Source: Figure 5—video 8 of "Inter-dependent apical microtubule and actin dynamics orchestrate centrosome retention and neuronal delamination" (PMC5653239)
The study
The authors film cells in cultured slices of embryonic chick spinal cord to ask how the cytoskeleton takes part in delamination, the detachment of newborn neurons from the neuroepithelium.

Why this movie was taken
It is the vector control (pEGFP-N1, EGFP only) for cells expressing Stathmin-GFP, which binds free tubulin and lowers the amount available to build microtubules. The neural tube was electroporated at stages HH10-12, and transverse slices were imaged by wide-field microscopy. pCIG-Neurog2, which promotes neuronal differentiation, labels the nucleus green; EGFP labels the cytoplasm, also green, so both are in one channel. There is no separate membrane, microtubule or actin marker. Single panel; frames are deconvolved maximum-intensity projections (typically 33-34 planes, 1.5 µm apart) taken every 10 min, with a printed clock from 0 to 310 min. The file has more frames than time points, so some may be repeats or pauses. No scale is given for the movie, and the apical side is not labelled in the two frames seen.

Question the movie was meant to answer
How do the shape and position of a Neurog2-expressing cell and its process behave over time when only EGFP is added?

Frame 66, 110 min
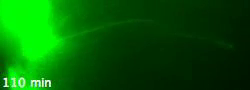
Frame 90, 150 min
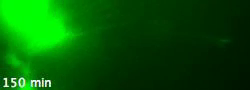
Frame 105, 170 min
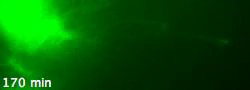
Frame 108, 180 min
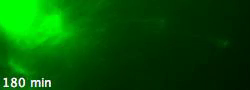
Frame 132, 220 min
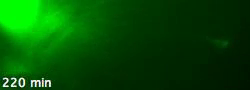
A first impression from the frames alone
The putative endfoot goes through two pinching-like episodes: one reverses, the later one persists. The tip draws out from about 110 min. At 120-140 min it resolves into two parts with a weak stretch between them, and by 150-170 min it is again a single streak, then compact. A shaft is traceable behind it at 160 min and again at 200-260 min. From 270 min it elongates again, bends at 280 min, and at 290-310 min separates into two spots where the bend was. The notes treat the 140 min gap and the 290 min split as unrelated. Together they could be one cell making a failed and then a lasting attempt at apical abscission, with tip elongation before each. Other work attributes abscission to actomyosin constriction behind the tip; a reversible first attempt is not mentioned in the background. That these are attempts at all is inference. Two overlapping endfeet, or a thin bridge below background, remain possible.

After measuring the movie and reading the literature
One real tip split; earlier "pinch" unsupported
In the one cell filmed, the tip splits off at about 290 minutes, as the paper shows, while the supposed earlier pinch at 120-140 minutes is a shallow unevenness in a faint, bent tip that these images cannot show to be a pinch.

The deciding tests, a membrane or myosin marker and the raw stacks, are not available here. What follows concerns one EGFP control cell leaving the neuroepithelium. The proposal is that its apical endfoot tries to pinch off twice: a failed attempt at 120-140 min and a lasting one at 290 min. The movie has 32 independent images.

The later event is real, at 3 of 3 time points from 290 min. The tip lengthens at 270 min, bends at 280 and is then in two parts. Signal between them falls by at least 93% along the axis and 83-99% across the whole section. The paper shows this as apical abscission in Figure 5 figure supplement 3B.

The earlier event is not shown to be a constriction. Two patches are visible at 120 and 140 min, but the dip between them is 20% and 16%. Slight smoothing cuts it to 8%, and slightly more nearly removes it, while 290 min still reads 91%. The summed cross-section shows no dip at either time. At 140 min the gap begins at a compression border. An axial dip of 15% occurs at 200 min, and deeper ones behind the tip at 50, 60, 90 and 260 min, so choosing two episodes is arbitrary. Passing dips appear in 3 of 3 other movies profiled, by the axial measure only.

Several results go against this reading. The cross-section measure also shows no dip at 280 min, just before the clear split, so it could miss an early neck; its sensitivity at close spacing was not tested. Simulated compression of an unbroken tip never reached the 120 min dip, so compression alone is not enough. At 120 min the dip also fits two close spots, so an overlapping second endfoot is possible, as adjacent endfeet in other controls suggest. At 140 min two free spots should give a deeper gap. The early profile resembles 280 min, when the paper already labels two parts: the axial profile cannot tell a bent tip from a forming neck.

The paper marks abscission sites for about two hours or more before separation in two other cells, so a long lead-in is ordinary.

Conclusion: one known abscission in one cell, with no adequate support for a reversible earlier attempt; the cause of the early unevenness is untested. Das and Storey 2014, the earlier key paper, could not be read.

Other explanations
1. Failed first attempt that relaxed. For: the two-part look at 120-140 min is about as strong as at 280 min (18% dip, 7% smoothed), where the paper already marks a withdrawing process and abscised particle. Against: no cross-section dip, block border at 140 min, an equal axial dip at 200 min (15%), passing dips in 3 of 3 profiled movies. About 10%.
2. Two overlapping endfeet. For: in Figure 5 video 1 a second strand shares the tip and stays when the first withdraws; in Figure 6 video 5 two neighbouring spots draw together and part; the 120 min dip fits two spots 8 px apart. Against: at 140 min, about 10 px apart, two free spots should give 34-53% and 16% is seen. About 15%.
3. Complete first abscission at 140 min with a lost particle. Against: at 150 min one streak spans both earlier positions, and the tip later brightens. About 2%.
4. Focus or brightness change. Peak cross-section signal falls from 430 (0 min) to 106 (130 min) and recovers to 376 (260 min). This may contribute to the main explanation; recovery excludes simple bleaching, but focus was not tested.

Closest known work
PMC5653239 (opened; nearest): same cell, single abscission shown, no failed earlier attempt described in the passages read. Nothing remains as new once the early episode is set aside. PMC7252506 (opened by passages): apical abscission in chick neural tube followed by cilium reassembly; no relaxed attempt in passages read. PMC8995095 (opened by passages): chick endfoot lateral protrusions extend and retract and are withdrawn before delamination; an ordinary source of shape change, not a neck that reopens. PMC5945229 (opened by passages): prospective neurons stay attached up to 20 h before retraction. PMC4066580 (Das and Storey 2014): tried, not in the open collection, not read. PMC8460252 (abstract only): retained apical contacts in incomplete delamination, zebrafish.

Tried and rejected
Ridge profiles at four smoothing levels, a cross-section integral, a block-border test, simulated rods and spot pairs (first run, a check, returned nothing; repeated smaller as). Compression as the sole cause was not supported by the rod simulation. Two and only two necks was rejected by similar or deeper dips at other times. Not run within the call limit: the cross-section test on simulated close spots and on the other movies, and a focus test. Not possible from this file: raw stacks and a membrane or myosin marker. Side finding not pursued: EGFP signal in the tip rises about threefold from 190 to 260 min and falls at the split, like the EMTB-GFP and F-tractin curves of Figure 6, so volume or focus might add to such curves; but this is one cell, and its tip was equally bright or brighter at 0-10 min.

